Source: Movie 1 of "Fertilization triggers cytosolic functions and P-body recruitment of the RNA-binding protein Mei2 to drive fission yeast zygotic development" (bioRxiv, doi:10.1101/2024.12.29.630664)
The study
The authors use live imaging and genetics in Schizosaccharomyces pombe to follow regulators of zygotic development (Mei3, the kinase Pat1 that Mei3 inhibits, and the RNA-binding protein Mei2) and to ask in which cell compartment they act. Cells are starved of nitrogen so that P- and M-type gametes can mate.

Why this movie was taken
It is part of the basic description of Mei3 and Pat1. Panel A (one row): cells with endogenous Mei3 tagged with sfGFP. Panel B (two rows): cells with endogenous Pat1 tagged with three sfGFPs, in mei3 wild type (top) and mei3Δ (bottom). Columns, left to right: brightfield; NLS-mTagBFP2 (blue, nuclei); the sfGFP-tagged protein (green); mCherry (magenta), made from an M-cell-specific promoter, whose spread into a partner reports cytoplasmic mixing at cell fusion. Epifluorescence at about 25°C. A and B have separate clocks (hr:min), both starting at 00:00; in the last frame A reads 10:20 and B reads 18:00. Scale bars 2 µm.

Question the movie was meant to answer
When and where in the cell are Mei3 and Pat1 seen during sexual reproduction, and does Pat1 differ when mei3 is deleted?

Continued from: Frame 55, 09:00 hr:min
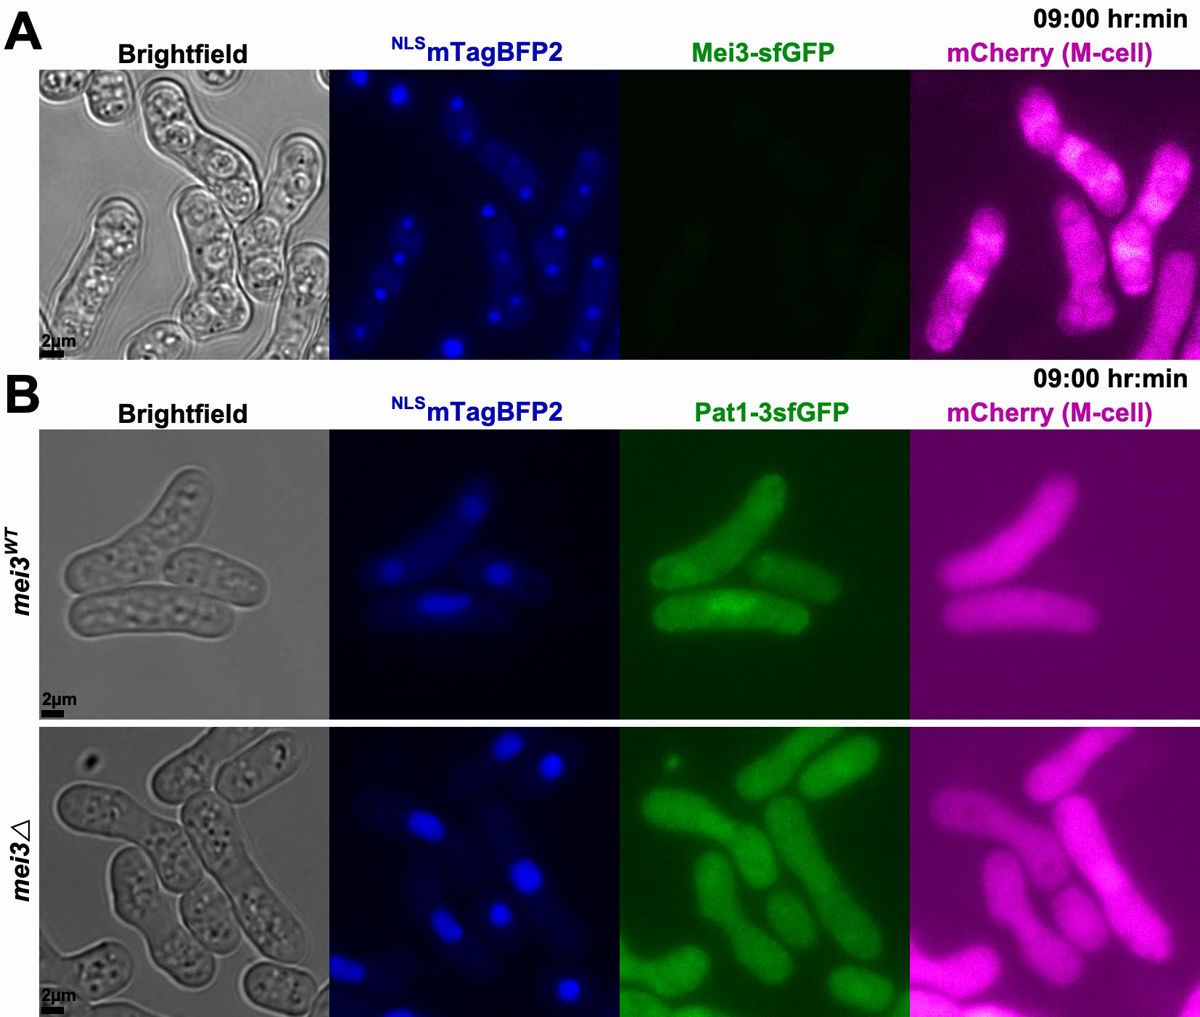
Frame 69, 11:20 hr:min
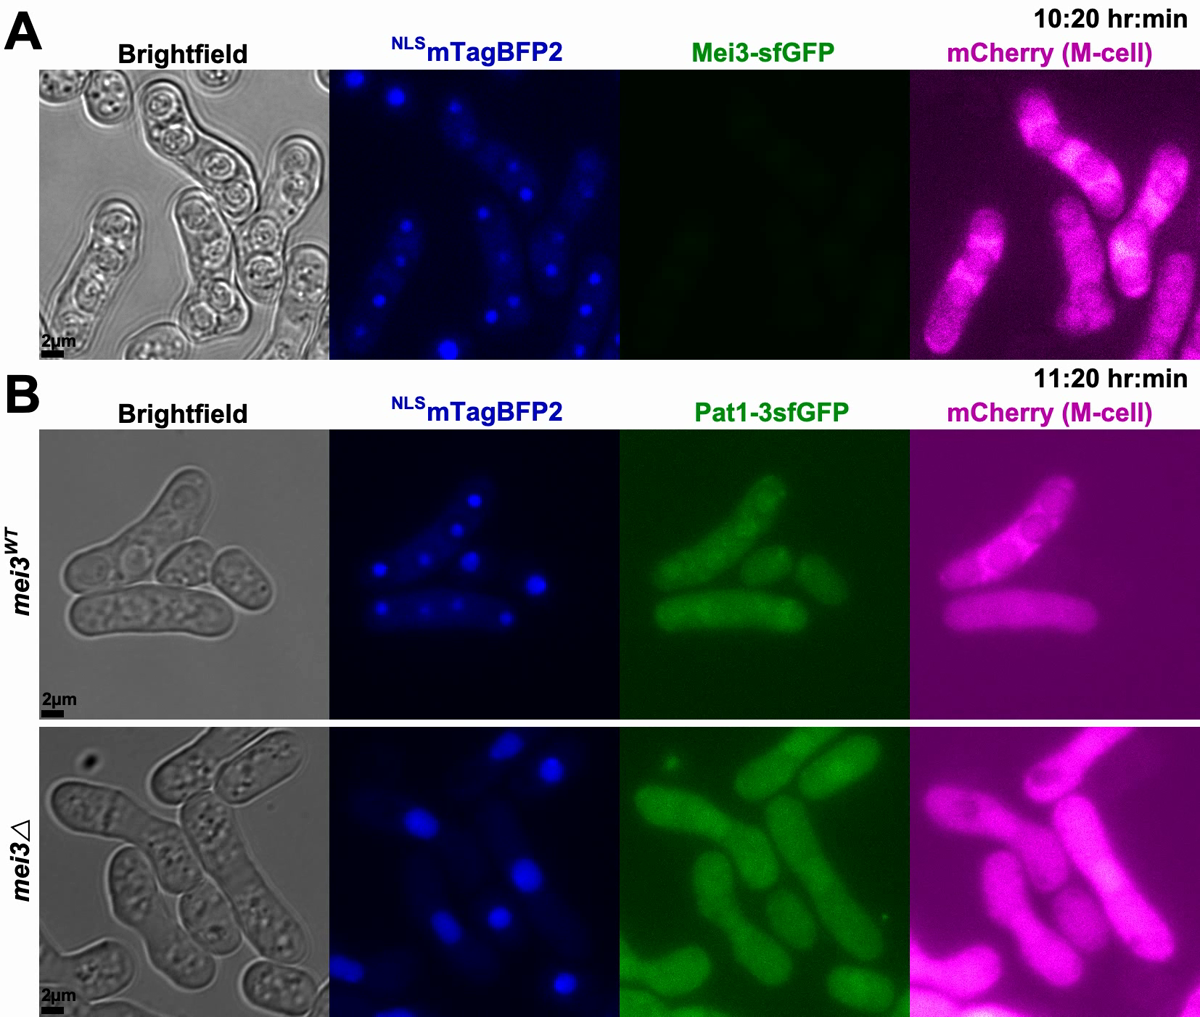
Both *mei3* wild-type Pat1 zygotes have now finished meiosis, while the *mei3Δ* zygotes remain arrested with single, compact nuclei. In the older wild-type zygote, NLS-mTagBFP2 disperses at 09:20 and small nuclei reappear from 09:30. Rounded outlines and uneven mCherry by 11:00–11:20 suggest spores are forming. The younger zygote's Pat1-rich nucleus becomes compact by 09:20, then Pat1 fades around 09:50. It has two nuclei by 10:10, disperses the NLS reporter at 11:00 and holds four nuclei at 11:20. Strong Pat1 accumulation thus again ends near prophase exit. The older zygote's small nuclei show modest Pat1 enrichment from about 10:10, still present at 11:20, possibly basal nuclear Pat1 after Mei3 loss.

The unmated wild-type cell underwent mitosis at 09:10–09:20 and divided into two sisters, without marked Pat1 enrichment. Starved cells thus still enter the cell cycle.

In *mei3Δ*, the recently fused pair's neck has widened and its mCherry brightened, so it remains active, but Pat1 shows no strong nuclear accumulation. Mei3 is therefore needed for meiotic progression beyond karyogamy, in line with the arrest before DNA replication reported for *mei3Δ* zygotes (PMC7815208). The Mei3 sequence ends at 10:20 with clearer spores and no detectable Mei3.

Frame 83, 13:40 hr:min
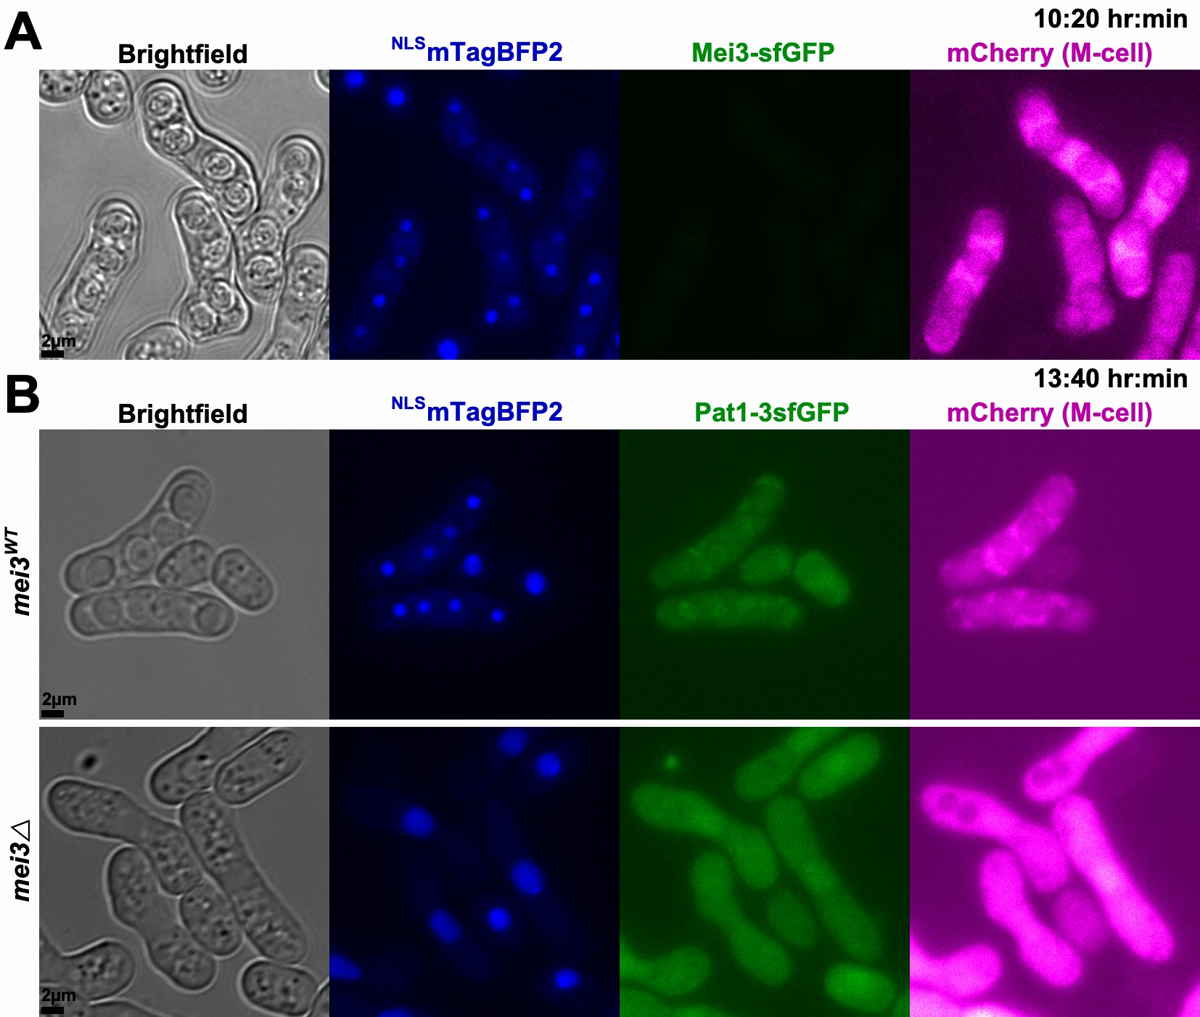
The younger *mei3* wild-type zygote has moved from meiosis into spore formation. NLS-mTagBFP2 fully re-concentrated in its four small nuclei by about 11:50. Its mCherry then became patchy from 12:30, and by 13:40 rounded outlines fill the cell, with mCherry bright between them. Forming spore membranes and walls probably separate spore cytoplasm from the leftover zygote cytoplasm. The older zygote's spores are also clearer. Pat1 is modestly enriched in the younger zygote's small nuclei around 11:40–12:50, then less so, repeating the older zygote's late enrichment. Since Mei3 is undetectable at this stage in panel A, this weaker enrichment is probably Mei3-independent.

One of the two unmated wild-type sisters begins to show faint M-cell mCherry, suggesting late M-cell differentiation.

The *mei3Δ* zygotes keep single, undivided nuclei without strong nuclear Pat1. Their M-cell mCherry keeps climbing while it is nearly level in the wild-type zygotes, so the arrested cells probably still run part of the gamete programme. mCherry-excluding compartments away from the nucleus, probably vacuoles, become clearer in one zygote, so these cells are still remodelling without starting sporulation.

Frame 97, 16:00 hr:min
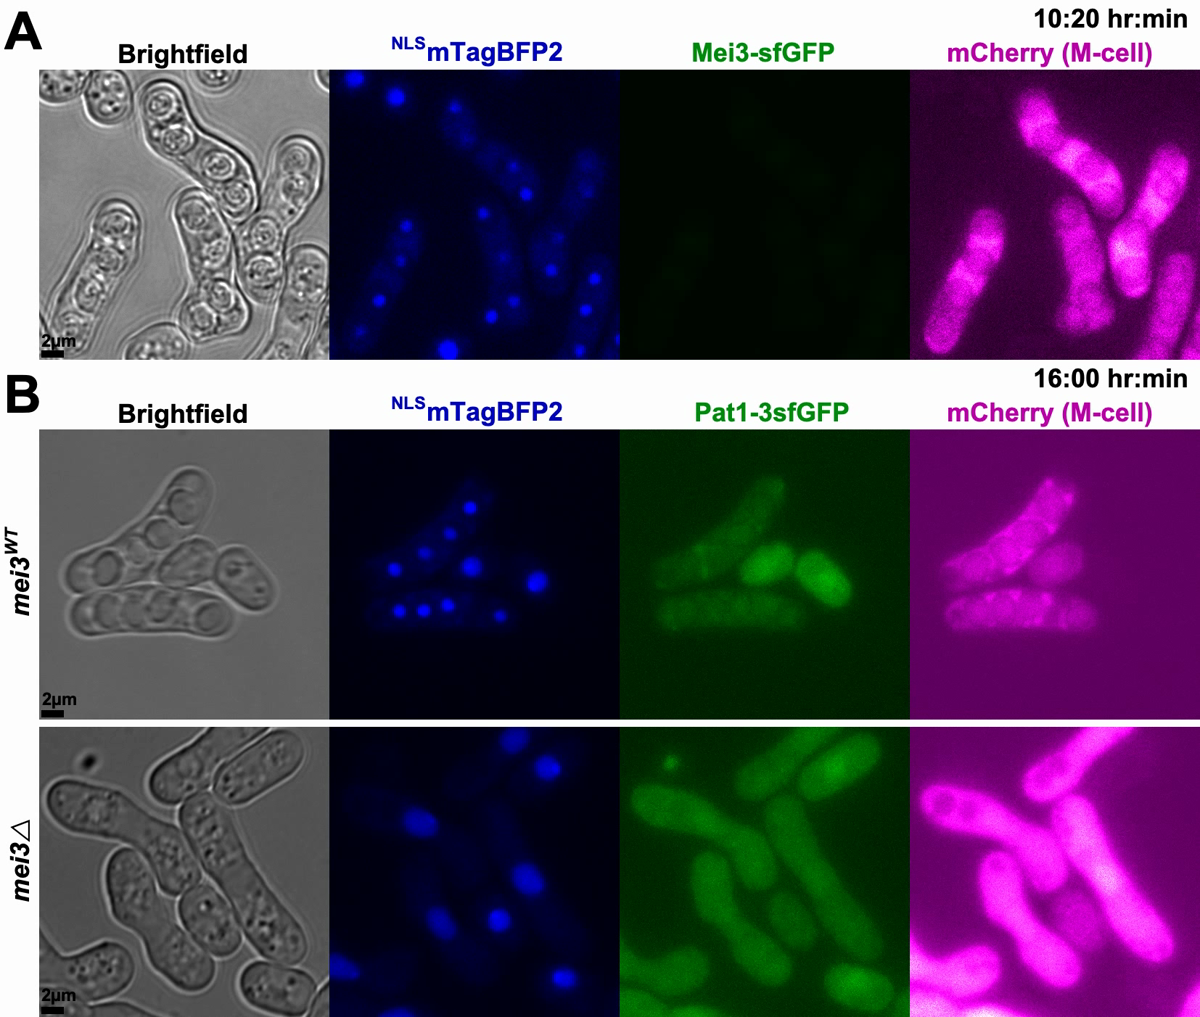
The *mei3* wild-type zygotes continue to mature spores, while the two unmated sister cells beside them retain an active gamete programme. Spore outlines sharpen in both zygotes, and M-cell mCherry is increasingly confined to thin seams between spores and small patches at the zygote ends, as expected if spore walls squeeze the leftover cytoplasm. Pat1 in the older zygote has dimmed and remains mostly between or around spores, perhaps through turnover, although bleaching could contribute.

Both unmated wild-type cells instead gain Pat1, so bleaching does not dominate there. mCherry also strengthens in one, supporting late M-cell differentiation. Pat1 is modestly concentrated over the nucleus in the other, most clearly at 15:40, although neither cell has fused. An unfused *mei3Δ* cell shows similar enrichment, so some nuclear Pat1 probably does not require Mei3. What distinguishes Mei3-positive zygotes is the strong accumulation after fusion.

The *mei3Δ* zygotes remain arrested with single nuclei. The faint Pat1 excess over their nuclei barely exceeds that of freely diffusing mCherry, so it mostly reflects cell thickness there rather than clear nuclear retention.

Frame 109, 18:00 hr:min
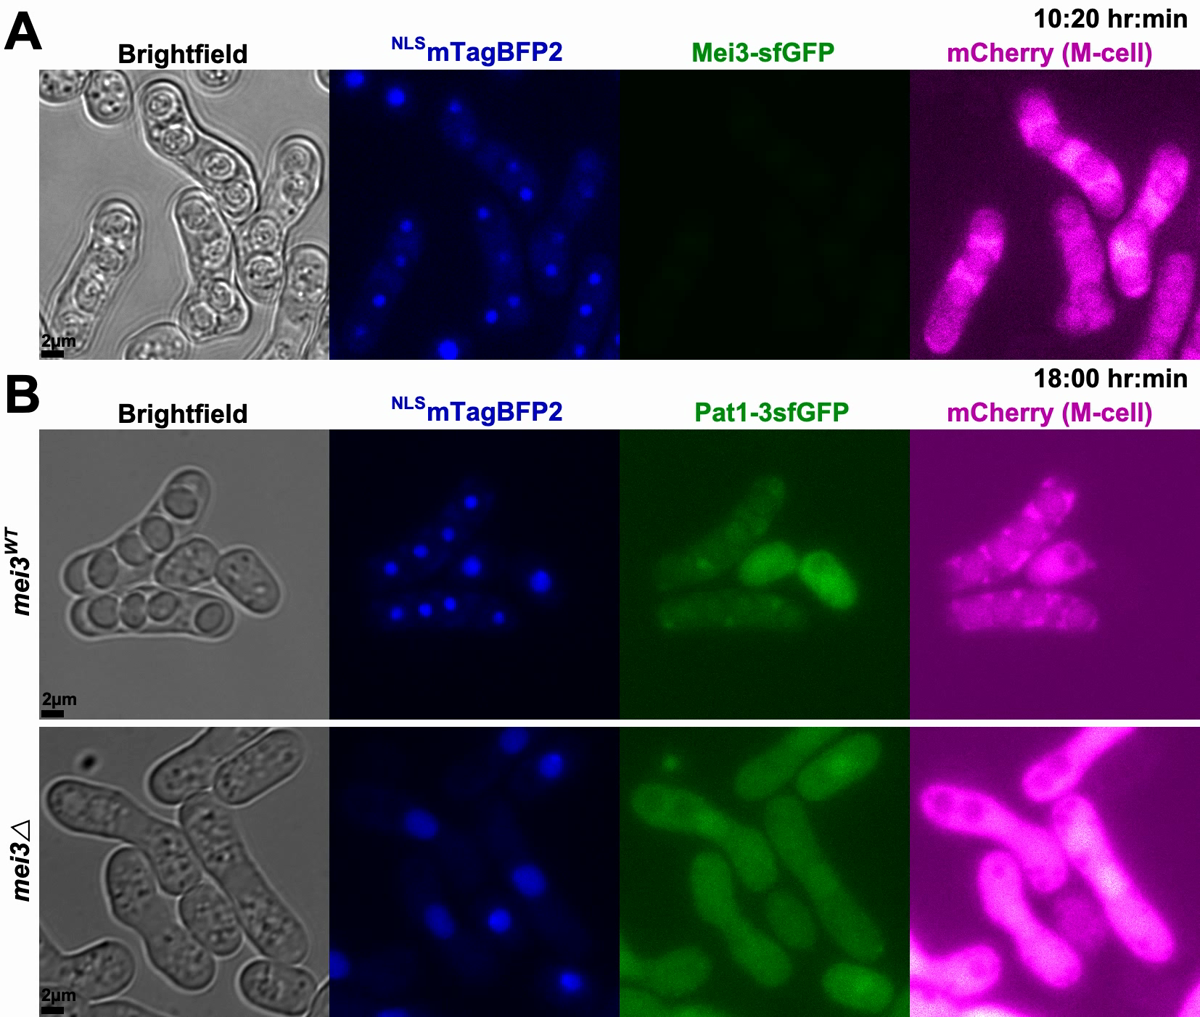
The *mei3* wild-type zygotes end as spore-filled asci, while the two unmated sisters beside them may be preparing to mate. Spores in both zygotes become rounder and sharper in brightfield, consistent with wall maturation. Pat1 is dim there, with small foci mostly between spores or at the ascus ends, as is mCherry, so both probably mark leftover ascus cytoplasm, though autofluorescence could add to the foci. The late M cell gains more mCherry, and at 18:00 a small pointed mCherry tip appears where it touches its Pat1-rich sister. This could be a mating projection or the start of fusion, but it is seen only at this last time point. mCherry has not filled the sister, and neither cell shows the strong nuclear Pat1 of zygotes.

The *mei3Δ* zygotes still have single nuclei and no spores, more than fourteen hours after the earliest fusion. Pat1 over their nuclei, including the long zygote's, remains little more than thickness predicts. Mei3 is thus dispensable for fusion and karyogamy, but needed for strong zygotic Pat1 accumulation and meiosis. Whether nuclear Pat1 inhibition itself drives meiosis remains untested here.

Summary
Starved P and M gametes fuse, and zygotes then switch on Mei3, known from other work to inhibit Pat1 and so permit meiosis (PMC7815208). In panel A, mCherry entered partners by 01:20–01:30, and by 01:50 Mei3 was bright in still-separate nuclei. The nuclei fused around 02:00–02:40, then stretched and moved as in horsetail prophase. From about 04:20–04:40 they compacted and Mei3 fell sharply. Four nuclei were visible by 06:40 and spores were forming by 09:00.

Pat1 was present in gametes from the start. In *mei3* wild type, the first pair had fused by 04:30 with Pat1 enriched in nuclei from 04:40, and a second pair, of sister cells, followed at 05:40–06:00. Enrichment lasted through prophase and faded near its end, before meiotic divisions and sporulation. In *mei3Δ*, the first pair fused by 03:30 and its nuclei joined around 04:10–04:20. Yet *mei3Δ* zygotes kept single nuclei, without strong Pat1 accumulation or spores, until 18:00.

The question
The movie answers clearly for localisation. Mei3 is undetectable in gametes (00:00), appears after fusion but before karyogamy (01:30–01:50), is mainly nuclear with a cytoplasmic pool (04:00), and disappears across prophase exit and the meiotic divisions (04:50–06:40). Pat1 is present throughout. It is largely diffuse in gametes, becomes strongly nuclear after fusion in wild type (about 1.8–2 times the cytoplasm, 05:10–06:40), and loses that enrichment around prophase exit. Arrested *mei3Δ* zygotes show Pat1 barely more nuclear than freely diffusing mCherry, apart from a slight rise just after fusion.

The Pat1 comparison rests on two wild-type and five *mei3Δ* zygotes, two of them at the field edge, and the two proteins were imaged in separate strains. Nuclear enrichment does not establish where Pat1 inhibition matters.

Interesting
First, M-cell mCherry roughly doubles in *mei3Δ* zygotes between 06:40 and 13:40, while an unmated *mei3Δ* M cell stays level and wild-type zygotes rise only until about prophase exit and then nearly level off. Mei3 may help to shut down gamete transcription after fusion, consistent with the third-gamete mating reported for *mei3Δ* zygotes (PMC7815208). I am moderately unsure, since stable mCherry could simply accumulate; a short-lived reporter or mRNA imaging of M-specific genes would test this.

Second, nuclear Mei3 drops once nuclei have compacted, while a younger neighbouring zygote stays bright and later repeats the fall. This probably reflects timed degradation, perhaps linked to prophase exit. I am confident of the timing but not the mechanism; proteasome inhibition, prophase arrest and stabilised Mei3 could separate degradation from reduced synthesis.

Third, Pat1 becomes modestly enriched in postmeiotic nuclei (from about 10:10 in one zygote and 11:40–12:50 in the other), when Mei3 was undetectable in panel A, and in some unmated cells. A Mei3-independent import or retention route, perhaps allowing Pat1 to act again, is possible. Confidence is low because epifluorescence mixes focal planes and the excess over mCherry is only about 1.1–1.3-fold; confocal imaging of Mei3 and Pat1 in the same cells, with a Pat1 activity reporter, would help.

